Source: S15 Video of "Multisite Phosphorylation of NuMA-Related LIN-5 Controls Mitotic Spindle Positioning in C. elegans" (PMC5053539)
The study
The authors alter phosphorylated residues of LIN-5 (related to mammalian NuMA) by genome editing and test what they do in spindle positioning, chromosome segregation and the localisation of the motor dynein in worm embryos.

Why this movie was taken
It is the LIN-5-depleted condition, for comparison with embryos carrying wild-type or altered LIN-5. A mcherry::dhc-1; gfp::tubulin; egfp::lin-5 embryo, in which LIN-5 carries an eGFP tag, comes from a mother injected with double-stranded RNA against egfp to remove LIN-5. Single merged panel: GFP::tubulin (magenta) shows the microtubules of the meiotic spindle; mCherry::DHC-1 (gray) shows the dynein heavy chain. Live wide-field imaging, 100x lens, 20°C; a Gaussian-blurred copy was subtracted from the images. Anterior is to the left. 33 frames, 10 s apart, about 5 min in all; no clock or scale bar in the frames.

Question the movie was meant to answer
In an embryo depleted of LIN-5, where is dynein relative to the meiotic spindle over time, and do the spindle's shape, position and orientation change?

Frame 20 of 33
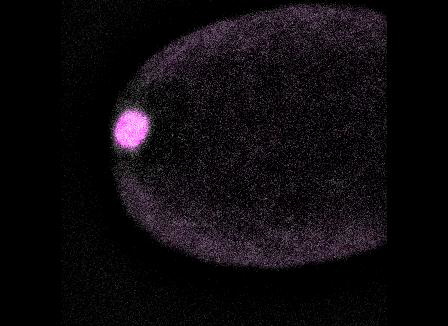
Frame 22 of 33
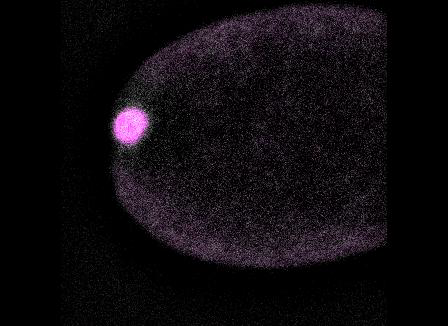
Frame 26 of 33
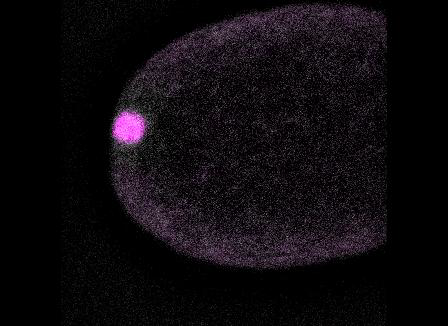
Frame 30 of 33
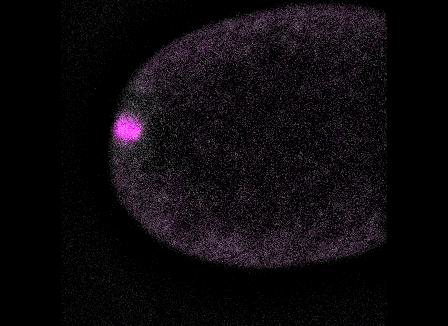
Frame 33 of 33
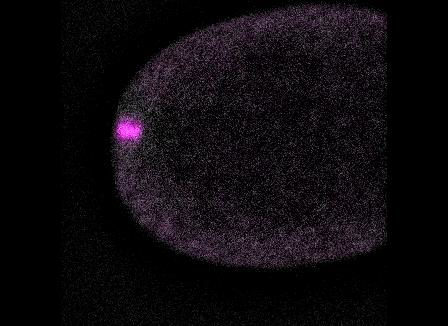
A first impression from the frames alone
The final bar points into the cytoplasm, and could be a midzone of an unrotated spindle or a late turn without detectable dynein. Seen: the nearly round spindle thins along the cortex much more than in depth and becomes a short bar perpendicular to the membrane, with dim tubulin shoulders on both flanks; the bar is slightly tilted in frame 31 and straighter by frame 33. DHC-1 is not enriched on it. Inference: persistent midzone microtubules with poles along the cortex fit the shoulders, but a perpendicular bar is also what a turned late-anaphase spindle looks like. The two readings have opposite meanings for LIN-5: separation parallel to the membrane would endanger polar-body formation, while a late turn would reveal a dynein-independent way to orient the spindle.

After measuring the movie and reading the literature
Final spindle bar, probably an unrotated midzone
In one worm egg lacking LIN-5, the meiotic spindle shrinks to a short bar pointing into the egg; in one normal egg the late bar lies along the membrane instead, which suggests the first spindle never turned, but no chromosomes or poles are marked to prove it.

Two limits come first. The deciding test, whether chromosomes lie at the ends or the flanks of the bar, cannot be run because neither chromosomes nor poles are marked. And the perpendicular bar is present in 1 of 2 loss-of-function embryos that reach this stage.

In C. elegans female meiosis the spindle shortens into a ball, turns its pole axis from along the cortex to pointing into the egg, and then separates the chromosomes. LIN-5 brings dynein to the poles for that turn. Is the final bar of this LIN-5-depleted embryo a late turn, or the remnant of a spindle that did not turn?

The bar is real. In the unsaturated tubulin movie its long axis lies 83-89 degrees from the local cortex in frames 28-33, with aspect ratio up to 1.52. Width along the cortex halves, from 32 to 16 px, whereas depth goes from 27 to 22 px. Dynein forms no polar foci and its diffuse enrichment fades from about 1.5 to 1.2 times nearby cytoplasm. The 'shoulders' are smooth tails, and the tilt of frame 31 disappears when measured against the cortex.

The one wild-type embryo opened is the useful comparison. The paper reports rotation in 10 of 11 controls, and Fig 7B shows dynein plates flanking an oblique tubulin ball. In the wild-type tubulin movie the late bar lies along the cortex, 0-7 degrees, 21 x 17 px; the depleted bar is 22 x 16 px with axes exchanged. A turned spindle at this stage is therefore probably a plate parallel to the membrane, and the depleted bar is most simply an unrotated midzone plate seen edge-on. The bar also does not lengthen.

Several measurements go the other way. The fitted axis moves from 10 to 87 degrees over frames 18-25, although mostly while the outline is nearly round. Texture is oblique before the bar appears, and the early spindle has no clear axis. The T168A embryo, called indistinguishable from depletion by the paper, ends at 22-32 degrees. I put failed rotation at about 65%, a late turn at 18%, and a tilted or disorganised spindle at 15%.

The source paper already reports failed rotation and gradual dynein loss in this condition; its figure stops at the round stage. Rotation defects after lin-5(RNAi) are also reported in PMC8963883. Key older papers could not be opened. This is mostly an ordinary consequence of a reported defect; its value is the warning that the long axis of late tubulin need not be the spindle axis.

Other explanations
Late turn without dynein foci, the bar being the pole axis itself: about 18%. For: between frames 18 and 25 the fitted axis passes 10, 31, 38, 33, 35, 49, 74, 87 deg, broadly one direction, and texture is oblique beforehand. Against: the shape is nearly round (aspect 1.06-1.2) while that angle changes, so thinning along one axis gives the same flip; in wild type, where rotation is reported, the fitted axis never exceeded 33 deg in frames 20-36, so the fit does not follow a turn; depth does not rise; the bar does not elongate.
Tumbled, tilted or out-of-plane spindle, or disorganised poles, so that a single-plane outline does not report the pole axis: about 15%. For: oblique texture; poorly defined starting axis; T168A ends at 22-32 deg after starting at about 57-88 deg; dynein/LIN-5 loss splays poles (PMC8963883). Against: bar direction is stable for six frames.
Focus change or display artefact: about 2%. For: single plane, wide field. Against: present in the unsaturated tubulin movie and smooth over more than six frames.

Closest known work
PMC5053539 (source, opened): nearest. Same embryo and condition; reports failed rotation and gradual DHC-1 loss; does not describe the perpendicular bar. What is left as new: only the bar's shape and direction after the published still, in one embryo.
PMC8963883 (opened by passages): dynein depletion, and lin-5(RNAi) or aspm-1(RNAi), give improper spindle rotation in anaphase and splayed poles, with histone marked. Same defect; no perpendicular-bar description in the passages read.
PMC10775986 (opened by passages): normal order of shortening, rotation as the spindle shortens, then elongation from the shortest length at anaphase B; LIN-5 not removed.
PMC5684144 (opened by passages): poles disassemble and a central spindle drives separation, consistent with a midzone remnant; not about rotation failure.
PMC11042349 (opened by passages): nothing relevant in the passages returned.
Not readable: Crowder 2015 (PMC4551317) and a guessed id meant for Ellefson and McNally 2011 (PMC3216336); van der Voet 2009 was not returned by search. These may already describe late orientation of unrotated spindles.

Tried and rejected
Texture or fitted outline as a direct readout of pole axis: rejected as decisive, since texture jumps through low coherence in wild type too (0.12-0.13 at frames 27-28) and the wild-type outline does not follow the reported turn. Shoulders as chromosome or pole positions: rejected, only smooth tails. T168A as a clean test: starting orientation differs, but it is still counted as not repeating. First DHC-1 rendering was overexposed and redone. S12 could not be opened after five movies; folders of some further movies were visible in the sandbox but lay outside that limit and were not read, so Fig 7B stood in for the wild-type dynein poles. That Fig 7B and S10 show the same wild-type embryo was not verified.

